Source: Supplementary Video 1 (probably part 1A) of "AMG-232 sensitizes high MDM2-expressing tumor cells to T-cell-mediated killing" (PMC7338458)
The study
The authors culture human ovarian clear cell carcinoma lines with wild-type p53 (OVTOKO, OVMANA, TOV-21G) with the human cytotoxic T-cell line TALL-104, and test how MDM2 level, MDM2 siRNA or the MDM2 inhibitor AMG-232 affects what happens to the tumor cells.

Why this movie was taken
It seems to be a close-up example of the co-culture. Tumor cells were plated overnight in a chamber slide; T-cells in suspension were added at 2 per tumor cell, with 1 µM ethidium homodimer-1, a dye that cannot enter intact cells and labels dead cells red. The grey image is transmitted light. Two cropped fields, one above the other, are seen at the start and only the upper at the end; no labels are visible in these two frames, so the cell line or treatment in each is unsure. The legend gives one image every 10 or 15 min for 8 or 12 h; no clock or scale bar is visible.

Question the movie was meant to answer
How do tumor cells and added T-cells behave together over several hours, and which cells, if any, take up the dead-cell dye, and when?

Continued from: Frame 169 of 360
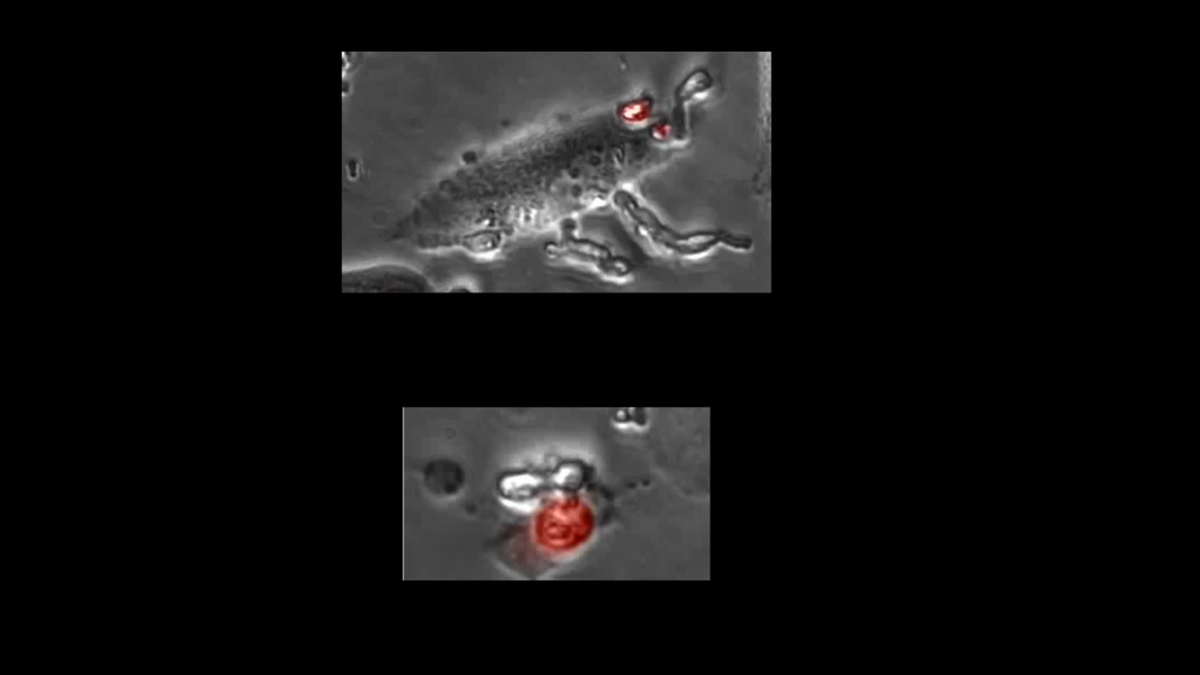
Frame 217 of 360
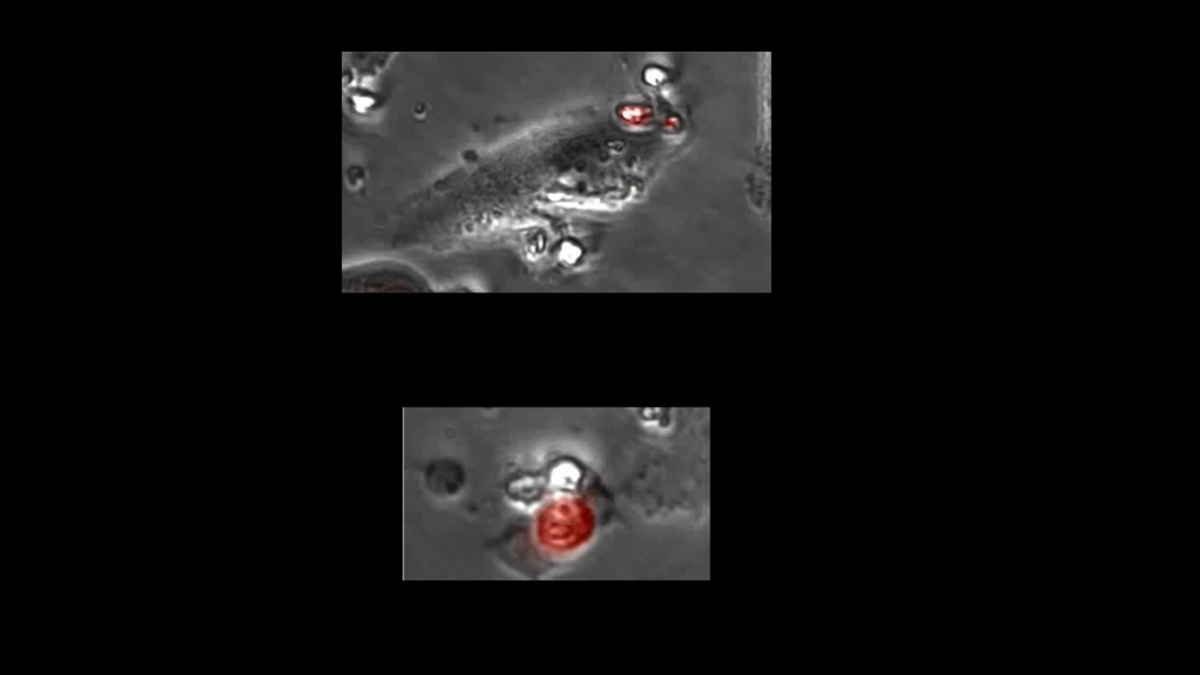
T-cells now press their attack on OVTOKO more closely, yet its membrane still holds. The very long T-cell shortens against the lower margin, and it or its neighbour climbs onto the tumor cell body beside the dark spots. The margin there becomes concave over several time points, probably through T-cell pushing or local retraction of OVTOKO's edge. The T-cells finally flatten into a long refractile band along it. Such spreading enlarges the contact area and could support synapses, but granule delivery remains unseen.

Another T-cell slides inward along the margin, alternately stretching and rounding; two compact cells end up there. OVTOKO excludes ethidium homodimer-1 throughout, so brief contact alone no longer explains its survival well, though weak killing still could. A faint dye signal appears in the neighbouring cell at the crop's corner, too weak and incomplete to call death.

TOV-21G's nucleus stays labelled and unfragmented and keeps its signal, while the weaker dye in its remaining cytoplasm falls by roughly a fifth. That could mean RNA is being lost from the dead cytoplasm, although bleaching is possible. Its two unlabelled T-cells remain, and one ends up rounded and refractile, so engagement persists well after target death.

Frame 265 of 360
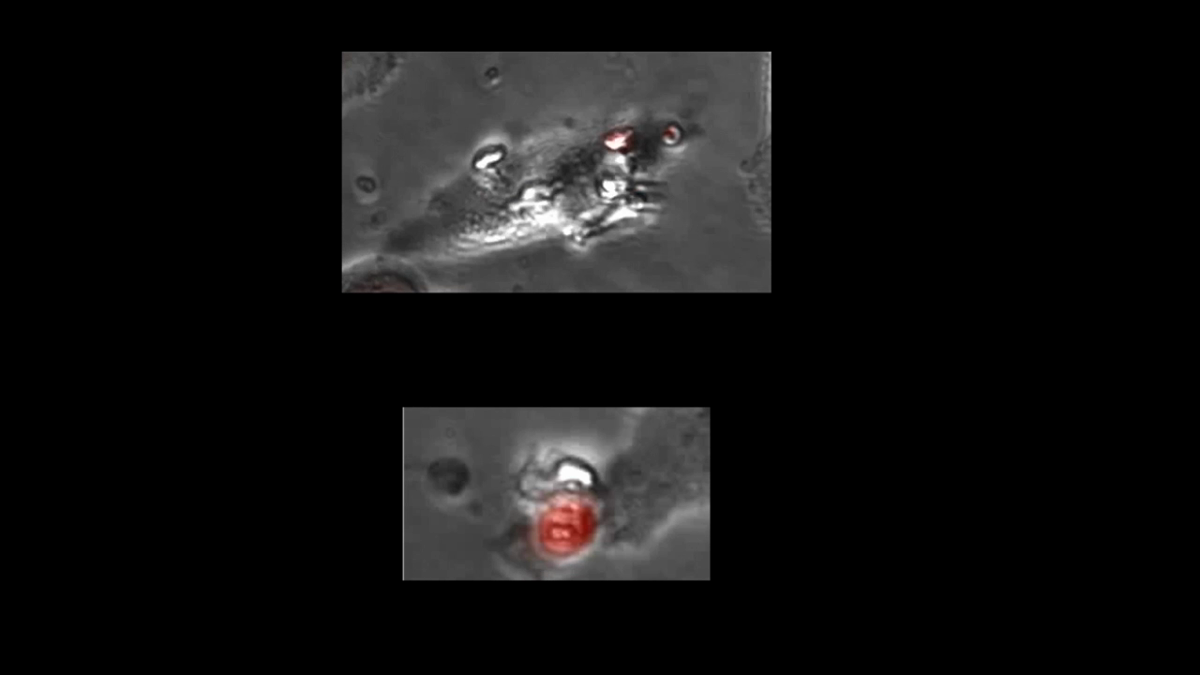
T-cells now move from OVTOKO's margin onto its body and engage it from several sides, yet the tumor cell still excludes ethidium homodimer-1. They flatten toward its tapered end and along the opposite end, then one refractile strand, probably a stretched T-cell, spans the body before compact shapes replace it. Others reach the upper margin. Such crawling and repeated reshaping fits continued probing, although lytic granule delivery cannot be seen. The earlier concavity in the lower margin smooths out within a few time points, so it was reversible deformation rather than lasting collapse. OVTOKO's broad end later narrows and looks rougher; stress, retraction or overlying T-cells could explain this. The larger dead body moves inward, perhaps pulled by the T-cell stretched beside it.

TOV-21G's corpse stays labelled and unfragmented while its unlabelled T-cells keep reshaping. A granular neighbour, probably another tumor cell, spreads up to the corpse without taking up dye, so death there has not visibly spread.

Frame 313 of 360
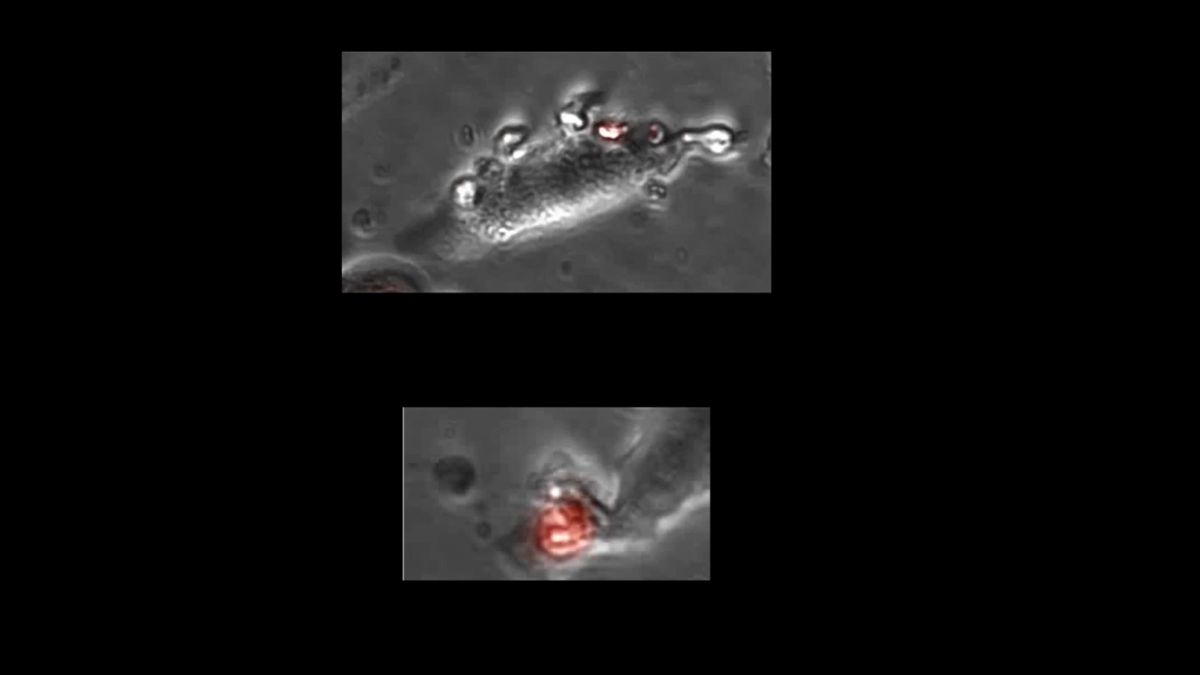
OVTOKO comes through the close engagement intact as its T-cells move off its body and regroup at its edges. One T-cell stretches from the body across the upper margin, then rounds up there beside the larger dead body. Others gather along the same margin toward the tapered end. At the opposite end, a T-cell swings outward, elongates past the tip, then rounds up while keeping a long, thin tether. That looks like a crawling cell with a trailing attachment, so contact is loosening there but not fully broken.

The uncovered OVTOKO body is continuous, granular and free of ethidium homodimer-1, so the roughness I noted earlier was probably mostly overlying T-cells. It remains narrower than at the start, perhaps through reduced adhesion or migration. Survival does not show whether it resisted lytic granules or received few.

TOV-21G's corpse stays labelled and does not clearly fragment, but its nuclear signal weakens by about a sixth; bleaching, a focus shift or slow loss of DNA could each explain that. Its T-cells flatten and reshape against it, while the granular neighbour partly draws back, still excluding dye.

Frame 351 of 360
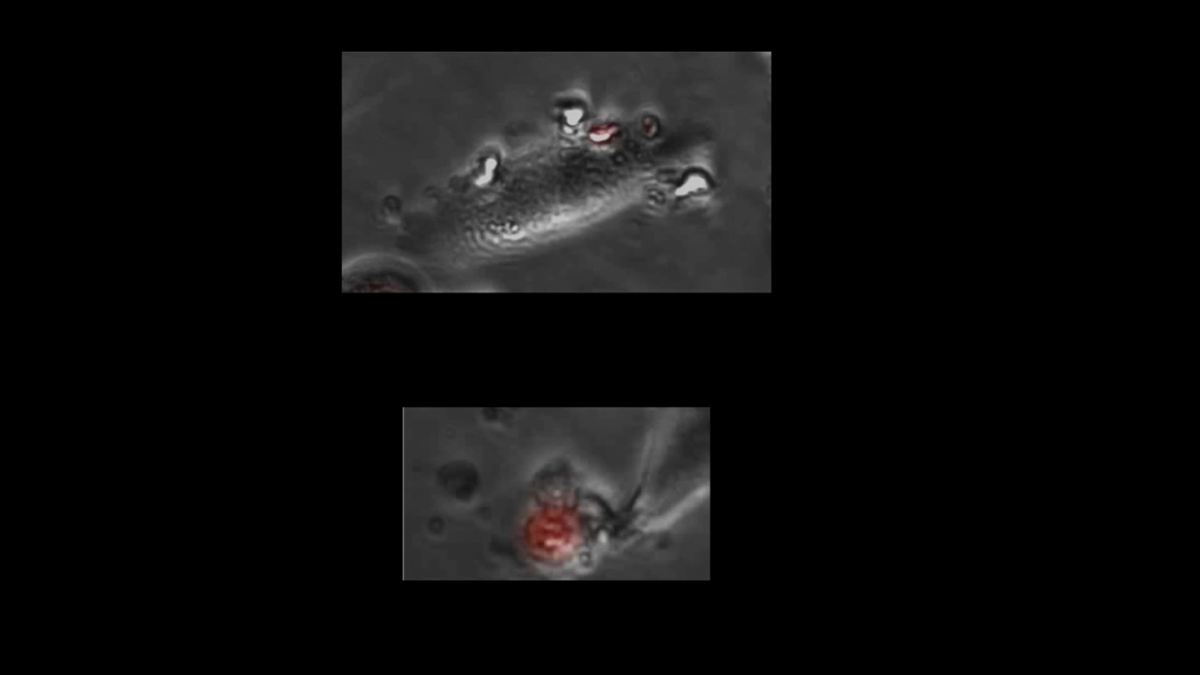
OVTOKO nears the end of this record alive by the dye test, its T-cells still held mostly at its edges. One T-cell leaves the tapered end, rounds up against the faintly labelled neighbour, then goes out of view, so contacts are still being exchanged. At the opposite end, the tethered T-cell stretches away, folds back beside the small dead body, swings outward again and finally compacts near the tip. Its return weakens my reading of a contact loosening: this T-cell probes the same target repeatedly. Another stands out from the upper margin on a narrow base for several time points, then compacts against it.

TOV-21G's corpse stays labelled and unfragmented; its apparent weakening accompanies a fade-out. Between it and the granular neighbour, dark strands become more prominent, perhaps a T-cell reaching across or the neighbour's retracting edge. The neighbour excludes dye.

The outcomes fit MDM2-linked protection, but one cell per line cannot separate that from other line differences or weaker granule delivery.

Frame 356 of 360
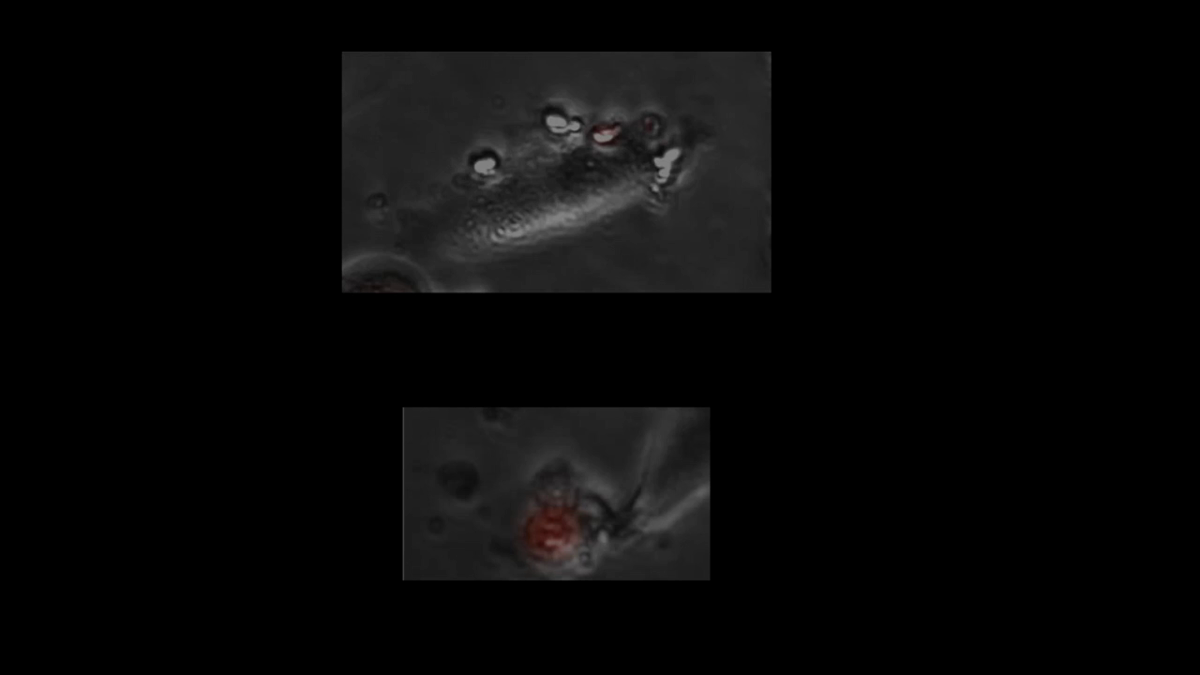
OVTOKO's T-cells are still motile and engaged at the last change in this record, and the tumor cell still excludes ethidium homodimer-1. In a single time step, the T-cell just beyond the broad end moves back against it and becomes a lobed, elongated body along that edge, which supports repeated probing of one target rather than departure. On the upper margin, the T-cell nearest the larger dead body tilts over and gains a small lobe, while the one toward the tapered end rounds up. Actin remodelling probably drives these shape changes, but none of them shows a synapse or granule release. OVTOKO's body stays spread and continuous without blebbing, so survival holds for one more time point.

TOV-21G's corpse, its T-cells and the granular neighbour stay identical across this step because that field still shows the same time point, so the stillness does not mean quiet T-cells. The weaker nuclear dye follows the fade-out, so it does not mean dye loss.

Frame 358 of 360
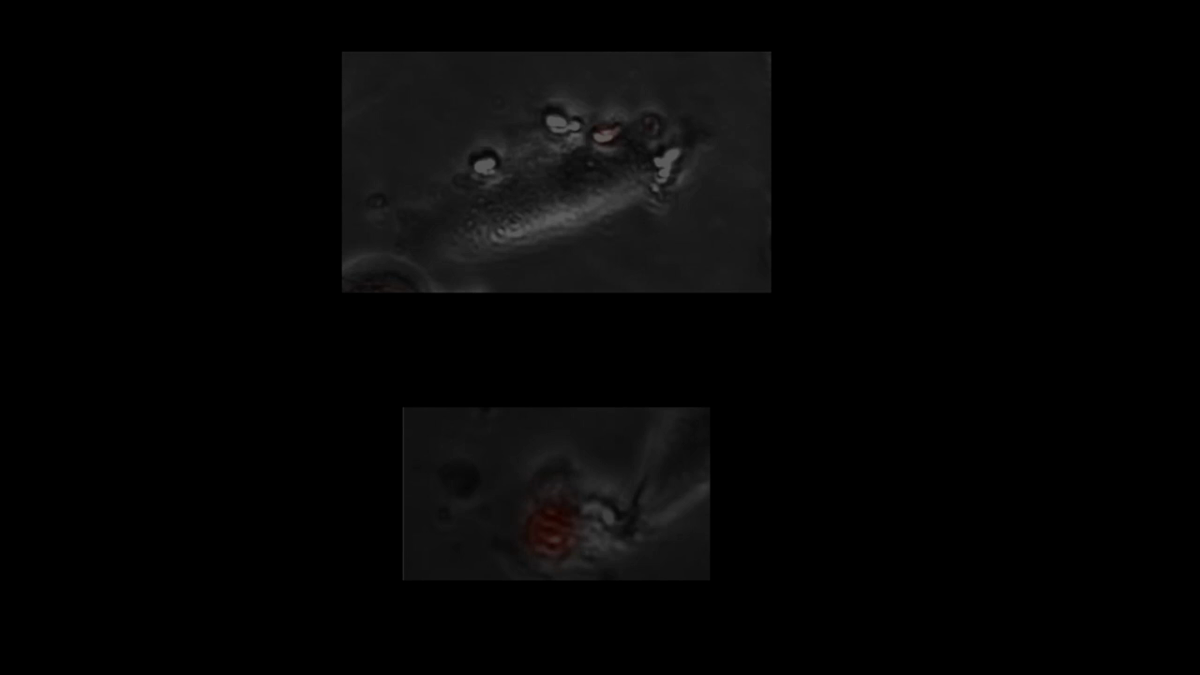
The T-cell material beside TOV-21G's corpse is still reshaping, so contact with this target continues long after its death. In one time step, the dark arch between the corpse and the granular neighbour gives way to a curved, refractile body pressed against the corpse, and the small rounded pieces below it are no longer distinct. This is probably an unlabelled T-cell contracting or thickening through actin remodelling. It makes a T-cell reaching across more likely than a retracting edge of the neighbour, although a dark strand still runs toward that cell.

The dead nucleus stays labelled and roughly the same size. Its more banded texture does not show fragmentation, and its dimming follows the fade-out. The neighbour still excludes ethidium homodimer-1.

OVTOKO and its T-cells do not change, and its field probably repeats one time point, so this adds nothing to its survival time.

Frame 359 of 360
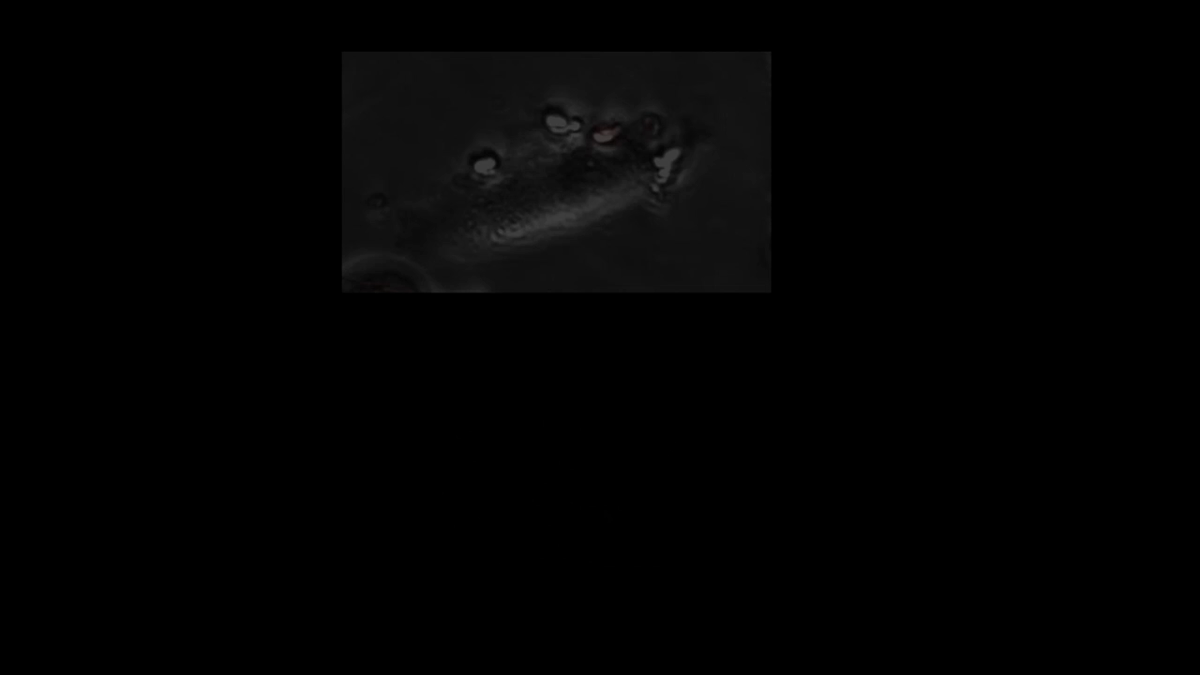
Neither OVTOKO nor its T-cells visibly change over this last step. The tumor cell's body stays continuous and free of ethidium homodimer-1, with T-cells in the same rounded and lobed shapes along its upper margin and broad end. This is probably the same time point held again, so it does not extend the observed survival.

TOV-21G's field has gone dark because its clip has ended. That is not a loss of cells or dye; its corpse was still labelled, with T-cell material beside it, when last seen.

The faint dye signal in OVTOKO's corner neighbour is still present. If that neighbour is also OVTOKO, which this crop cannot show, survival may not be uniform in this line. The record therefore supports one tumor cell dying and one surviving under T-cell contact, with MDM2 as a possible but untested cause.

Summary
TALL-104 T-cells crawl, attach and probe carcinoma cells. In other work, they release granzyme B within about 10 min of meeting a target, without MHC restriction [PMC522821]. Ethidium homodimer-1 reports when a target's membrane fails. MDM2 drives p53 degradation [PMC5342744] and might alter sensitivity to attack.

Each image is held for six frames, giving 60 images per field. A companion 12 h movie has about 72 images, so the interval is probably 10 min and this record about 10 h. TOV-21G was touched by probable T-cells and excluded dye at frame 12 (about 10 min). Dye was clear from frame 25 (about 40 min), first in the cytoplasm, then mainly in the nucleus by frame 56 (about 1.5 h), which it filled by 103 (about 2.7 h). The cytoplasmic haze later faded, and the nuclear signal weakened somewhat before the final fade-out, but the nucleus was never visibly fragmented.

OVTOKO, labelled high MDM2, met T-cells that repeatedly attached, stretched, climbed onto its body and regrouped at its edges. It narrowed and its margin deformed reversibly, but it excluded dye through the last image (about 10 h). The dye-positive bodies on it were probably debris or dead T-cells.

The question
The movie answers this partly. It clearly shows that T-cells are motile and engage both targets, and that of the two featured tumor cells only TOV-21G takes up dye, clearly from frame 25 and throughout its nucleus by 103. OVTOKO stays unlabelled despite contact (12, 121, 217, 265, 313, 359). One small dead body was labelled from the start (2), a second appeared by 103, and the neighbour in OVTOKO's corner is faintly labelled from about 173–179. Attached T-cells exclude dye.

The movie does not show why the outcomes differ. It has one featured cell per line, no T-cell-free or MDM2-manipulated control and no view of granule release. The companion movies help: late in a wide-field movie, about 10–12 dye-positive objects lie among TOV-21G with T-cells and 3–5 among OVTOKO, against one and none without T-cells. MDM2 siRNA fields of OVTOKO and OVMANA end with more labelled area than their controls, although the OVTOKO siRNA field already held some at the start. These are single fields, and objects are not all tumor cells.

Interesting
1. TOV-21G admits dye without obvious blebbing, cytoplasm first, and its nucleus stays whole. Other cytotoxic T-cell targets round, shrink and bleb within 15 min of contact [PMC4979520]. This could mean perforin-led lysis rather than classical apoptosis. Confidence is moderate for the pattern and low for the mechanism, since blebbing could fall between images. Test with a caspase-3 reporter, annexin V and perforin blockade, imaged every minute.

2. T-cells keep reshaping on TOV-21G's corpse to the end, about 9 h after dye entry. In a companion close-up, a T-cell leaves its dead target roughly 20 images after dye entry, and in other work target death helps killers disengage [PMC4979520]. Delayed release could limit serial killing, or newcomers could replace the killer. I am confident that contact persists, but not that the same cells stay. Track individually labelled T-cells and compare dwell time on live and dead targets, with caspase inhibition.

3. OVTOKO narrows and its margin indents, then smooths, under T-cells, while its neighbour becomes faintly labelled. Solid-tumor cells can recover from sublethal perforin damage when hits are too sparse [PMC8410835], so this could be damage with membrane repair and uneven resistance, or simply migration and pushing. Confidence is low. Test with calcium and ESCRT-III reporters, degranulation imaging, T-cell-free controls and MDM2 knockdown across many cells.

